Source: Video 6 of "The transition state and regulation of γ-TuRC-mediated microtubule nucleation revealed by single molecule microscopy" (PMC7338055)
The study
The authors purify the γ-tubulin ring complex (γ-TuRC) from Xenopus laevis egg extract, biotinylate it, fix it to coated coverslips, add fluorescent αβ-tubulin and film microtubule nucleation by TIRF microscopy. No cells are present.

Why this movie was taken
It tests three proteins previously proposed as γ-TuRC activators. Six panels, each row a control (left) and the added protein (right). Top: buffer or γ-TuNA motif of CDK5RAP2 (6 µM with γ-TuRC, 3 µM with tubulin). Middle: buffer or NME7 (6 µM, then 1 µM). Bottom: without or with 10 nM GFP-TPX2. All use 10.5 µM bovine brain tubulin, 5% Cy5-labelled, shown gray in the upper two rows and red in the bottom row; GFP-TPX2 is green. γ-TuRC itself is not shown in a colour. γ-TuRC amounts vary between preparations, so compare within a row. The printed clock counts seconds from the start of the reaction, 140 to 298 s, apparently about 2 s per distinct frame. Scale bar 10 µm.

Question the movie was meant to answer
Does each added protein affect microtubule nucleation from γ-TuRC, and where is the GFP-TPX2 signal?

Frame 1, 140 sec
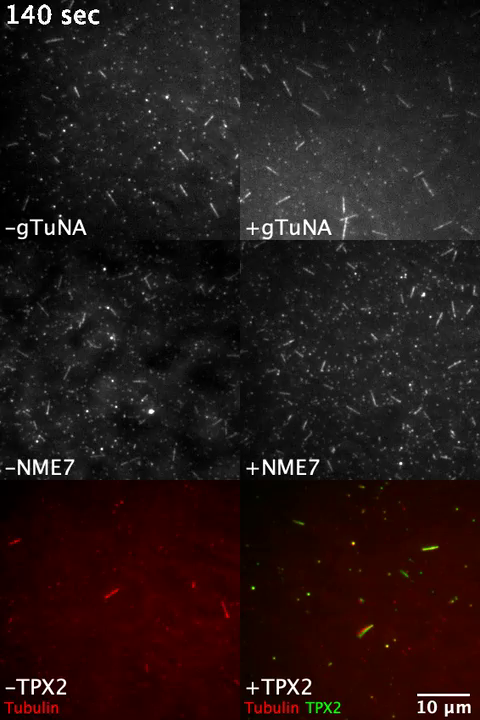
Γ-TuRC, a ring of γ-tubulins, templates microtubules: αβ-tubulin dimers add onto it until enough lateral contacts form for the assembly to pass a kinetic barrier, after which the plus end elongates while the ring caps the minus end. Other work shows that spontaneous nucleation is slow at moderate tubulin concentrations, and that purified γ-TuRC has an open ring that matches the microtubule lattice imperfectly. An activator might therefore close the ring or stabilise the first tubulin contacts. The experiment asks whether γ-TuNA, NME7 or TPX2 raises the number of nucleation events.

By 140 s the barrier has already been crossed many times. Short, straight microtubules, mostly 1–3 µm long, lie in every panel, including all three controls, so none of these proteins is strictly required. The smaller tubulin spots could be very short microtubules, adsorbed tubulin or aggregates; they cannot be counted as nucleation events yet. The +γ-TuNA and +NME7 fields may hold somewhat more clear filaments than their controls, but one time point cannot separate nucleation rate from uneven background or γ-TuRC density. Both TPX2-row fields hold only a few microtubules. GFP-TPX2 already coats the microtubule lattice along its length, and also forms spots lacking an obvious filament, which may be TPX2 bound to γ-TuRC, glass or itself.

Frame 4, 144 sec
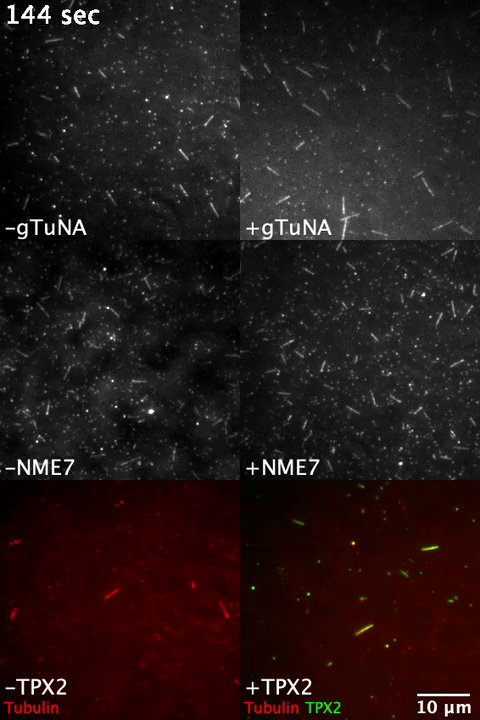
Microtubule elongation is too slow to resolve over 4 s. From other work, plus ends at about 10 µM tubulin add roughly 10–20 nm per second, so each filament should gain less than 0.1 µm, below the optical limit. Accordingly, the microtubules in both upper rows keep their lengths and number, and neither γ-TuNA nor NME7 shows an effect over this interval.

The one clear arrival is in the −TPX2 control, where a microtubule about 2 µm long appears between 142 and 144 s. It cannot have polymerised that fast, so it was probably made earlier and either landed from solution or swung down into the thin TIRF layer; it is not a new nucleation event.

With TPX2, one microtubule's tubulin and TPX2 signals lie side by side at 140 s but coincide by 144 s. The filament probably pivoted on a tether between the two channels' exposures, so the mismatch was motion, and TPX2 does lie along its lattice.

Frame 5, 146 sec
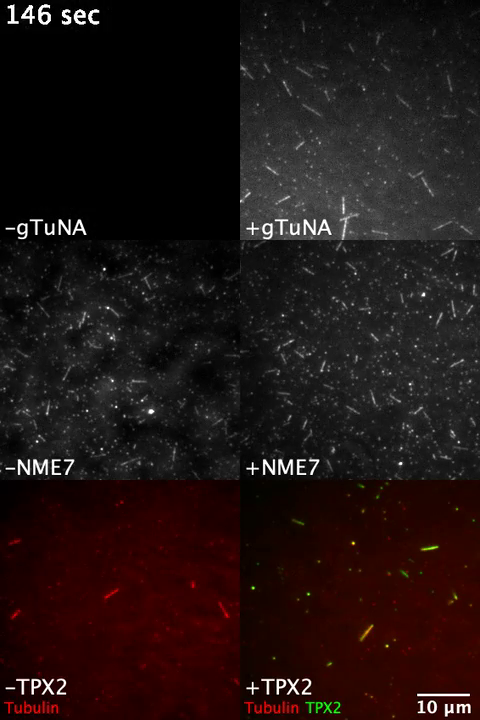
Microtubules in the TPX2 row are swivelling on their attachments rather than growing. The GFP-TPX2-coated microtubule in the lower half of its panel turns by roughly 20° in 2 s, with one end staying nearly in place while the other sweeps round. This supports the earlier idea of a tethered, pivoting filament. Probably γ-TuRC holds the minus end to the glass through its biotin link while thermal motion swings the rest, although non-specific sticking at one end would look similar. A short microtubule near the left edge of the −TPX2 control also changes angle, so this mobility does not require TPX2. GFP-TPX2 stays along the lattice as its microtubule turns, as expected if it is bound there.

The −γ-TuNA panel goes completely blank, losing background as well as filaments, so this is a missing image, not depolymerisation. The +γ-TuNA field and both NME7-row fields show no clear new microtubules or resolvable growth.

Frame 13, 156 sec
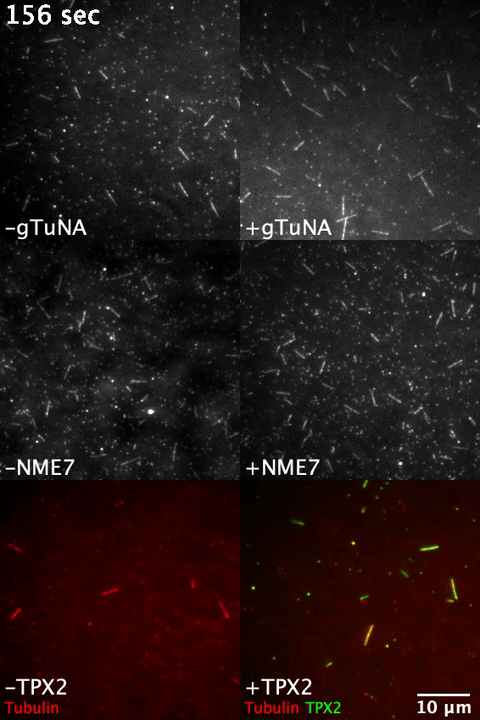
Microtubules in the TPX2 row keep swinging in and out of the thin TIRF layer, and this motion still outpaces growth. With TPX2, a microtubule nearly 4 µm long lies flat by 150 s near the right edge, where only a short doubly labelled patch was visible at 146 s. At 148 s mainly its TPX2 signal shows, so it swung down between the two channels' exposures. Polymerising that length in 4 s would take almost 1 µm per second, far too fast, so an existing filament probably held near that patch came down. It carries GFP-TPX2 along its length, again placing TPX2 on the lattice.

About 5 µm beyond the held end of the pivoting microtubule, a doubly labelled spot present since 140 s opens into a short rod at 150 s and again, at another angle, at 154–156 s. Reappearing in the same place suggests a short microtubule tethered there and wobbling, rather than one born at 156 s. In −TPX2, the central and upper-left microtubules also turn.

The −γ-TuNA field returns with its microtubules intact, confirming the blank was a missing image. Neither γ-TuNA nor NME7 produces a clear burst of new filaments. Ten seconds of expected growth, roughly 0.1–0.2 µm, remains near the optical limit.

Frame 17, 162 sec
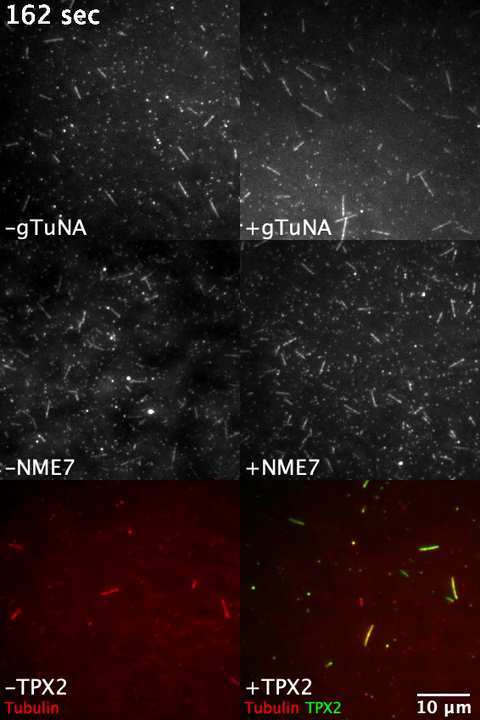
Microtubules continue to be moved by thermal motion faster than tubulin addition can lengthen them. With TPX2, the short rod beyond the held end of the pivoting microtubule fades at 158–160 s, but by 162 s its tubulin shows again at the same place and at a new angle, with little matching TPX2 signal. A tethered microtubule swinging between the two channels' exposures explains this better than detachment or TPX2 unbinding. In −TPX2, the short microtubule near the right edge tilts to a new angle, while a short rod about 2 µm long low in the field shows at 158–160 s and is gone by 162 s. A faint patch already marked that place at 140 s, so this too is probably a tethered filament dipping into the layer.

GFP-TPX2 stays along the lattices of the persistent microtubules. In −NME7, a bright compact tubulin spot arrives beside an existing filament between 160 and 162 s; it is probably an aggregate landing, since a new nucleus would start dim. In +NME7, one filament toward the upper right shortens from about 2.7 to 2.2 µm between 160 and 162 s, which could be a tilt or the start of depolymerisation. Neither γ-TuNA nor NME7 visibly adds filaments relative to its control over these 6 s.

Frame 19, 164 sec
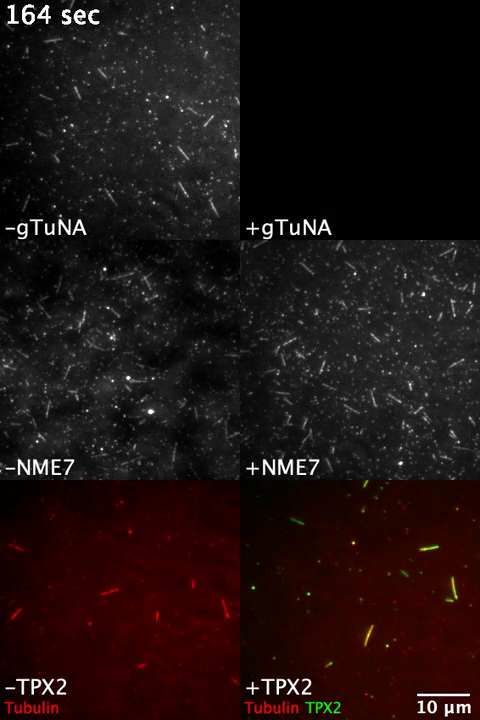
Existing microtubules keep entering the TIRF layer by thermal motion, even where TPX2 is absent. In −TPX2, two short rods about 2 µm long become clear, one to the right of and below the central microtubule and one low in the field, where a rod showed at 158–160 s. Tubulin addition at the expected rate would supply only about 0.02–0.04 µm in 2 s, so neither grew in that time. The return of the low one to its earlier place suggests a tethered filament; the other could be tethered or have landed. Other work shows that γ-TuRC-held microtubules can grow out of the TIRF layer and later lie down along the glass (PMC7280788), so a sudden appearance need not mean capture from solution. The short microtubule near the right edge of that panel also turns more upright.

With TPX2, the persistent microtubules keep their GFP-TPX2 coats, and the short one beside the long right-hand filament changes angle slightly. The tethered rod beyond the pivoting microtubule is only a faint spot again.

In +NME7, the filament toward the upper right shortens further, to about 1.8 µm; nothing in the row shows a burst of nucleation. The +γ-TuNA panel loses its background along with every filament, so this is a missing image rather than depolymerisation, and γ-TuNA cannot be assessed here.

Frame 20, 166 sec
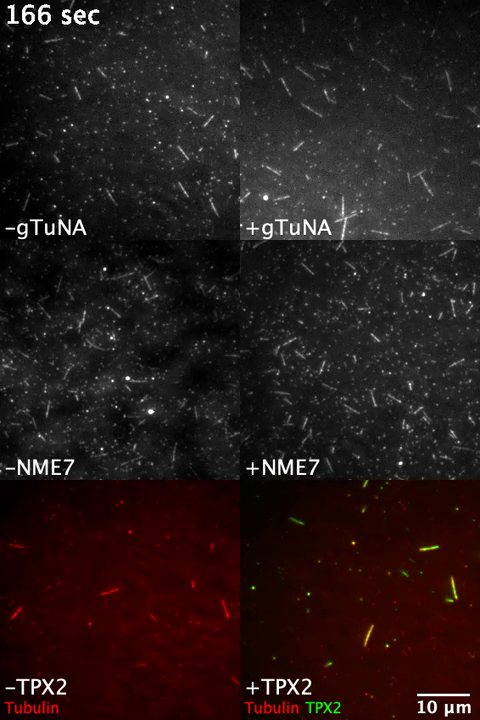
In the +γ-TuNA field the microtubules were never lost: the image returns with its background and many filaments, mostly 2–4 µm long, so the 164 s blank was a missing image. The field shows at most slightly more clear filaments than its control and no burst of new short ones, so a γ-TuNA effect on nucleation rate remains unproven. Near its lower edge an apparent filament about 8 µm long crosses a shorter one. Even at 30 nm per second, growth since the start would give only about 5 µm, so this is probably two or more microtubules overlapping or joined end to end, not one fast-growing product of γ-TuRC.

In −TPX2, one of the two rods that became clear at 164 s has already swung to a new angle and the lower one has dimmed, supporting loosely held filaments rather than new nucleation. GFP-TPX2 remains along the persistent lattices.

In +NME7, the filament toward the upper right is down to about 1.5 µm, its upper end still in place. Steady loss from one end over several frames favours depolymerisation over tilting. The rest of the NME7 row does not visibly change.

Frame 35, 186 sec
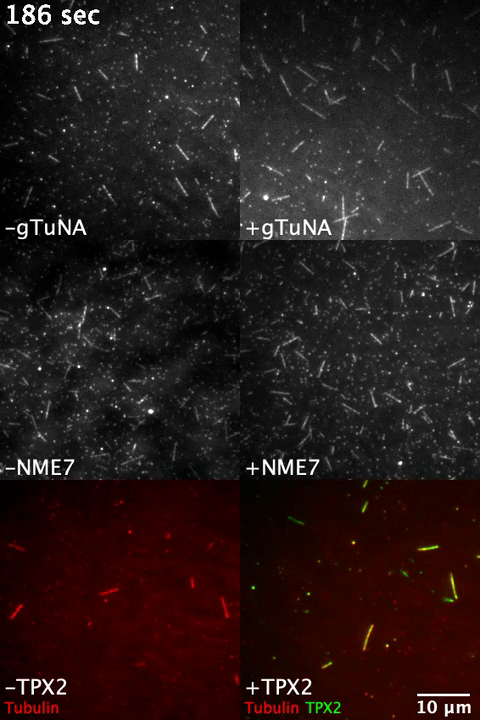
A microtubule in +NME7 completes a catastrophe, the switch from growth to rapid shortening. It falls from about 2.7 µm at 160 s to 0.8 µm by 172 s, roughly 0.2 µm per second from one end, and then holds near 1 µm.

Elongation can now be seen over 20 s. With TPX2, a small coated patch near the top lengthens smoothly from about 1.4 to over 2 µm with one end fixed, so it is polymerising rather than settling. The long right-hand and lower coated microtubules gain about 0.6 µm, the central one in −TPX2 nearer 0.3 µm.

Thermal motion continues. At 180 s a tubulin streak about 3 µm long extends for one frame from a compact TPX2-bearing spot in the upper part of +TPX2, so that spot may be a microtubule standing nearly upright. In −TPX2, the rod right of centre returns at 174–178 s before fading, and the low one returns faintly at 182–186 s, which suggests tethering at fixed sites. In −γ-TuNA, a filament 2–3 µm long appears between 166 and 170 s in the upper half and holds its place. In +γ-TuNA, a filament already present near the middle of the field becomes a V as a second arm comes down by 170 s. Neither arrival grew in 4 s, so neither is evidence of activation.

In −NME7, the bright spot beside a filament leaves by 170 s, supporting a loosely bound aggregate. No panel shows a burst of nucleation.

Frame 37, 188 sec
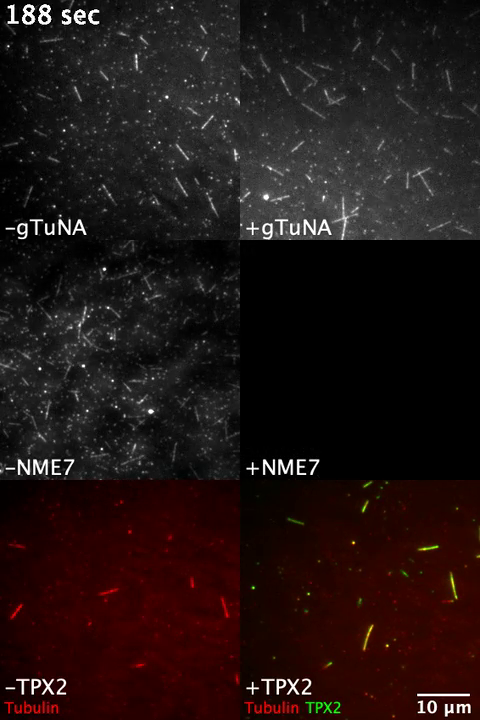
Thermal motion is still moving loosely held microtubules in the TPX2 row, while 2 s of tubulin addition (about 0.02–0.04 µm expected) stays invisible. In −TPX2, a short rod low in the field brightens from a faint streak, most simply an existing filament settling into the TIRF layer. With TPX2, a small TPX2-bearing patch appears left of centre, near where the rod was lost around 158–162 s. It may be the same filament or another returning to the surface, so it is not a secure nucleation event. The short filament beside the long right-hand one loses most of its GFP-TPX2 signal while some tubulin signal remains. It probably moved between the two channels' exposures, though TPX2 unbinding cannot be excluded from one frame. The persistent microtubules keep their TPX2 coats.

The +NME7 field loses its background along with every filament, so this is a missing image, not depolymerisation, and NME7 cannot be assessed here. The γ-TuNA row and −NME7 are essentially unchanged.

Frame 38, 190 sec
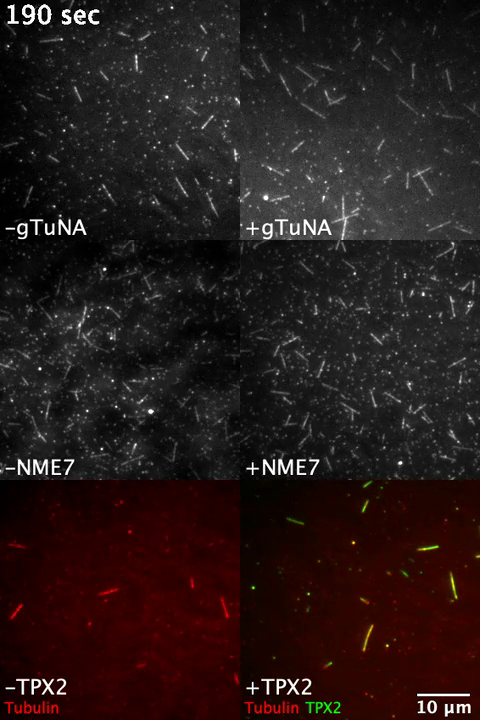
The microtubules in +NME7 were there throughout. The field returns with its background and dozens of filaments, mostly about 1.5–4 µm long, so the blank at 188 s was a missing image. Filaments this long need a minute or more of growth at the expected rate, so they started well before this interval. They look clearer than those in −NME7, but that control also holds many filaments under a dimmer, uneven background, so this is not yet evidence that NME7 activates γ-TuRC.

With TPX2, the patch left of centre becomes a short, tilted rod carrying both tubulin and GFP-TPX2. This suggests a microtubule turning into the TIRF layer, since 2 s of growth could not lengthen it visibly, and it again places TPX2 on the lattice. In −TPX2, the low rod that brightened at 188 s fades again, so it had only dipped into the layer rather than settled. The γ-TuNA row is unchanged.

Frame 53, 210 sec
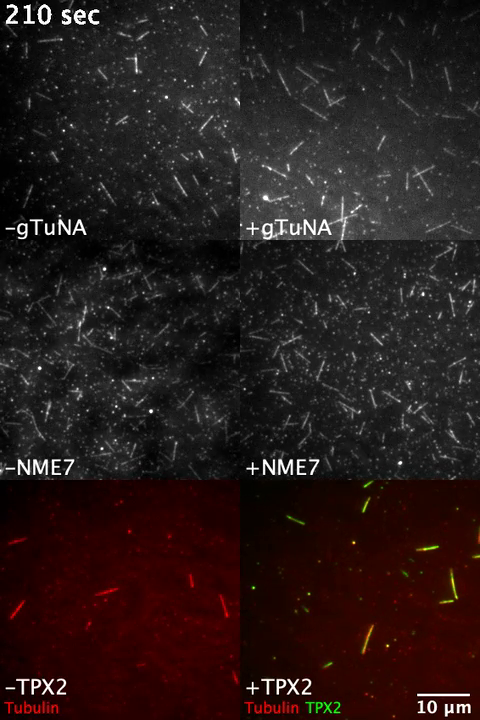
Microtubules in −γ-TuNA are undergoing catastrophe. One about 3 µm long shortens from 192 s and is gone by 200 s. One about 5 µm long near the lower right starts at 198 s and is down to about 2 µm by 210 s, and a third, 4.6 µm at 202 s, also reaches about 2 µm by 210 s. Each keeps one end in place and loses the other progressively, at roughly 0.25–0.5 µm per second, so these are depolymerising, not tipping out of the TIRF layer. Other work measured about 0.7 µm per second for brain microtubules (PMC4933209), so such speeds are plausible. Another filament appears mid-field, so a count there reflects nucleation, movement and loss together.

In +TPX2, the short filament beside the long right-hand one regains a clear rod carrying both tubulin and GFP-TPX2 by 194 s and keeps it, which favours movement over TPX2 unbinding at 188 s. The tethered rod left of centre vanishes at 200–204 s, returns at 206–208 s and vanishes again, as expected for a filament held at one site.

In −NME7, a curved filament near the lower left shows more of its length by 198 s. Microtubules are stiff, so the curve probably reflects pinning at several points or joined filaments.

The central and lower-left microtubules in −TPX2 gain about 0.5 µm, consistent with plus-end growth near 25–30 nm per second. No added protein produces a clear burst of nucleation.

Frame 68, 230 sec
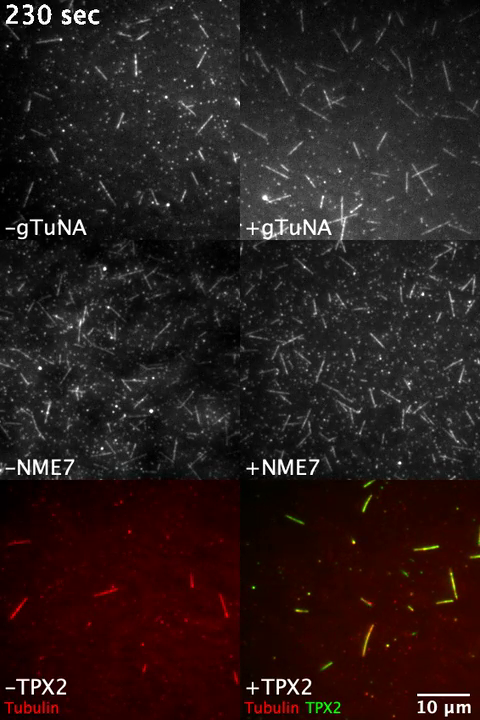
Microtubules in −γ-TuNA continue to shorten, and one recovers. The lower-right one from the previous interval disappears by about 216–218 s. Another, about 4.8 µm long at 220 s, loses one end until it is near 2.5 µm at 228 s, swings to a new angle and stops shortening, a probable rescue.

With TPX2, a rod about 2.4 µm long opens by 216 s at the left, where small TPX2-bearing spots already lay, and carries clear GFP-TPX2. At 220 s the tethered rod above the long lower microtubule returns, now about 2.2 µm; its tubulin and TPX2 signals are often displaced, so its more tubulin-rich look may partly be motion. Neither is newborn. Better nucleation candidates lie right of centre: a spot appears at 216 s where none was seen at 212–214 s and lengthens to about 1.3 µm by 228 s, and a neighbouring spot lengthens similarly while wobbling. Both carry TPX2.

The long lower TPX2-coated microtubule is bowed, probably from attachment at several points or movement during imaging. The horizontal coated one at upper right keeps lengthening by about 10–20 nm per second.

In −TPX2, the low rod reappears at its usual site and steadies from 224 s. A rod nearly 4 µm long shows at the lower left at 226–228 s, where one lay briefly at 194 s, and shrinks to a spot, most simply by tipping up. Neither γ-TuNA nor NME7 produces a distinct nucleation burst.

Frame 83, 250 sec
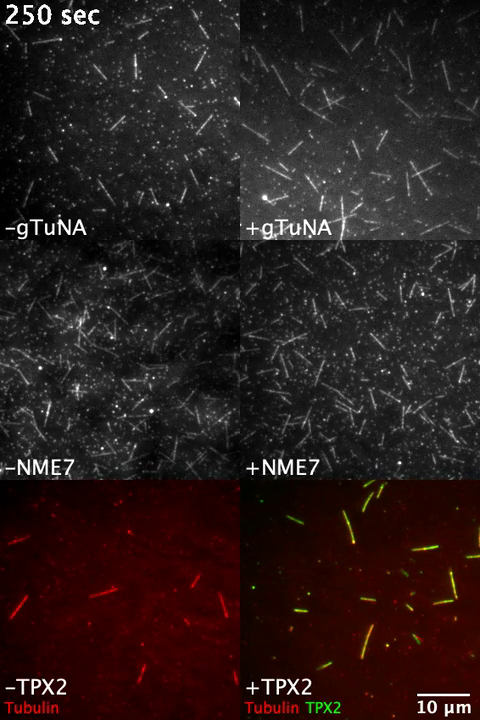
A GFP-TPX2-coated microtubule swings down into the TIRF layer from a spot that already marked its attachment. In the upper part of +TPX2, the compact spot that put out a brief streak at 180 s becomes one end of a microtubule more than 6 µm long at 236 s, which then stays. Growth cannot supply that in 2 s, so the filament was probably standing up from the glass. Some apparently filament-free spots can therefore be held microtubules seen end-on, although γ-TuRC itself is not labelled. Forming this length within 236 s needs at least about 27 nm per second, unless two filaments joined, so growth is probably faster here than my first 10–20 nm per second.

The tubulin-rich rod above the long lower microtubule pivots, its two signals separating and then coinciding by 250 s, which favours motion over sparse TPX2. It is now nearly 3 µm long, so it lengthens while tethered. The bowed filament straightens somewhat, weakening fixed multi-point pinning.

In −γ-TuNA, a filament about 3 µm long toward the left shortens from one end to about 1 µm between 236 and 246 s, another catastrophe, while the one that stopped shrinking at 228 s regrows slowly from about 2.5 to 3 µm. In −TPX2, a rod nearly 5 µm long shows right of centre only at 238–240 s. The NME7 row shows no burst.

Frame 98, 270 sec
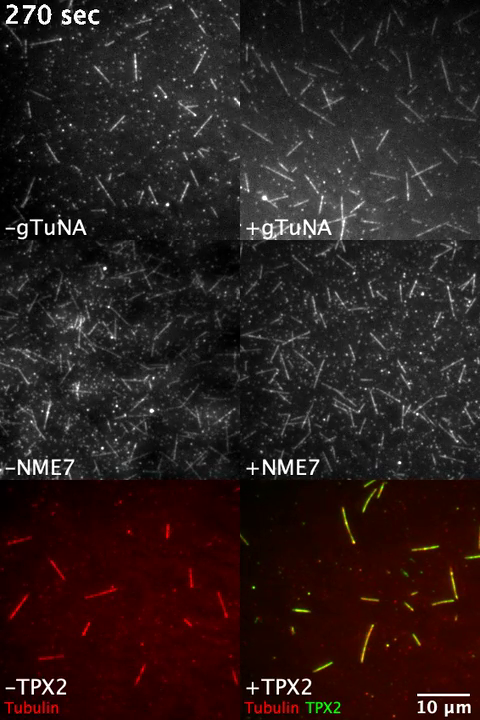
A GFP-TPX2-coated microtubule undergoes catastrophe, so a TPX2 lattice coat does not prevent it. At the upper left of +TPX2, a filament nearly 4 µm long starts to shorten at 250 s from the end that had been growing, is about 1.8 µm at 254 s and only a spot by 266 s. Its other end and its axis stay fixed. Loss runs near 0.4–0.5 µm per second at first, then about 0.1; TPX2 might slow the later phase, which is a guess. Earlier, this filament vanished and returned abruptly when it tipped, so gradual loss points to depolymerisation. A GFP-TPX2 spot with little tubulin remains at the held end.

The −TPX2 control gains visible microtubules with no activator present. A rod 5–6 µm long lies at the lower left by 256 s, where shorter rods lay briefly at 194, 226–228 and 236 s. One about 4.5 µm long follows toward the upper left by 260 s, and one about 3 µm long near the top by 266 s, where a short rod had also shown. A fourth opens out from an existing spot. All then stay. Repeated return to the same places suggests tethered filaments lying down, probably γ-TuRC products that become visible late, rather than capture from solution.

In +γ-TuNA, a 5 µm filament toward the upper right starts shortening at 268 s and is near 3 µm at 270 s. With TPX2, another filament arrives at the left edge, and persistent ones keep GFP-TPX2. The NME7 row shows no nucleation burst.

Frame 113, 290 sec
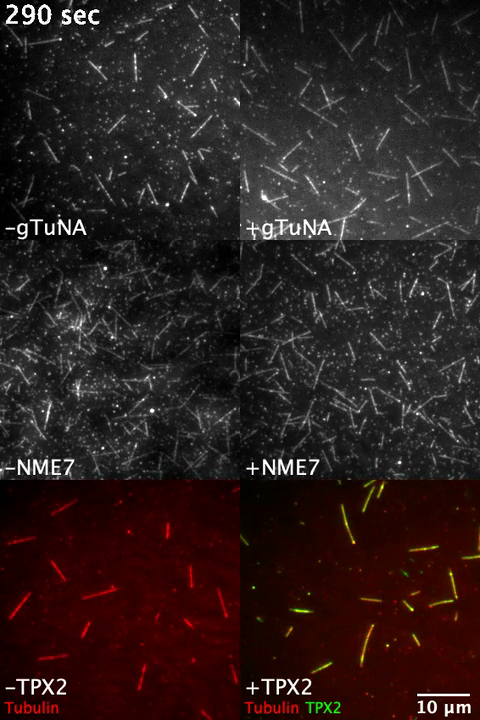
Growth and catastrophe now run side by side. In +γ-TuNA several microtubules depolymerise. One about 7 µm long at the upper left loses one end from 272 s and is gone by 286 s, at about 0.5 µm per second, and the one already shortening toward the upper right is nearly gone by 278 s. Low in the field, the upper arm of the cross shrinks from the crossing toward its outer end between 272 and 282 s, which supports the earlier view that the apparent 8 µm filament was more than one microtubule. A 3.5 µm neighbour is already shorter at 280 s and gone at 282 s, so it too probably depolymerised rather than detached.

Growth is clear in the TPX2 row. Over 20 s the central and lower-left microtubules in −TPX2 lengthen by about 0.7 µm and the lower coated one in +TPX2 by about 0.6 µm, but the horizontal coated one by only 0.2–0.3 µm. The gains are mainly at one end, as expected for plus-end growth from a held minus end, at about 12–35 nm per second. TPX2 remains along the lattice and gives no obvious growth advantage.

At the upper left of +TPX2, the spot left by the catastrophe lengthens again along the same axis, to nearly 1 µm by 290 s. The same held site, perhaps γ-TuRC or a short remnant, supports regrowth. A microtubule about 5.5 µm long lies down near the upper left of −TPX2 by 276 s and stays. The NME7 row is largely unchanged, and neither γ-TuNA nor NME7 produces a nucleation burst.

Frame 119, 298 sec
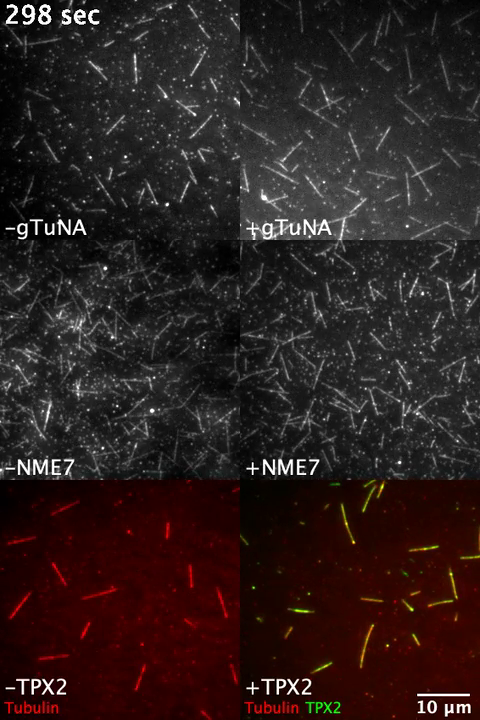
The microtubules are mostly settled and growing slowly, and 8 s adds little. At the 12–35 nm per second seen earlier, each should gain only 0.1–0.3 µm, near the optical limit. In −TPX2, a short filament to the right of the centre dims and lies flatter, and the low one tilts slightly, so tethered motion continues without any activator. The regrowing microtubule at the upper left of +TPX2 stays near 1 µm.

At the end, every control holds plenty of microtubules. −TPX2 has about 14 distinct filaments and +TPX2 about 17. The dense NME7 panels look broadly alike, with −NME7 at least as crowded, and +γ-TuNA and its control hold similar numbers. The movie therefore gives no sign of strong γ-TuRC activation by any of the three, though small effects remain possible because much nucleation preceded 140 s, filaments become visible late when they lie down, and catastrophes remove others. GFP-TPX2 clearly coats the lattices, so lattice binding does not by itself bring a large rise in nucleation. Its scattered spots cannot be assigned to γ-TuRC, which is unlabelled.

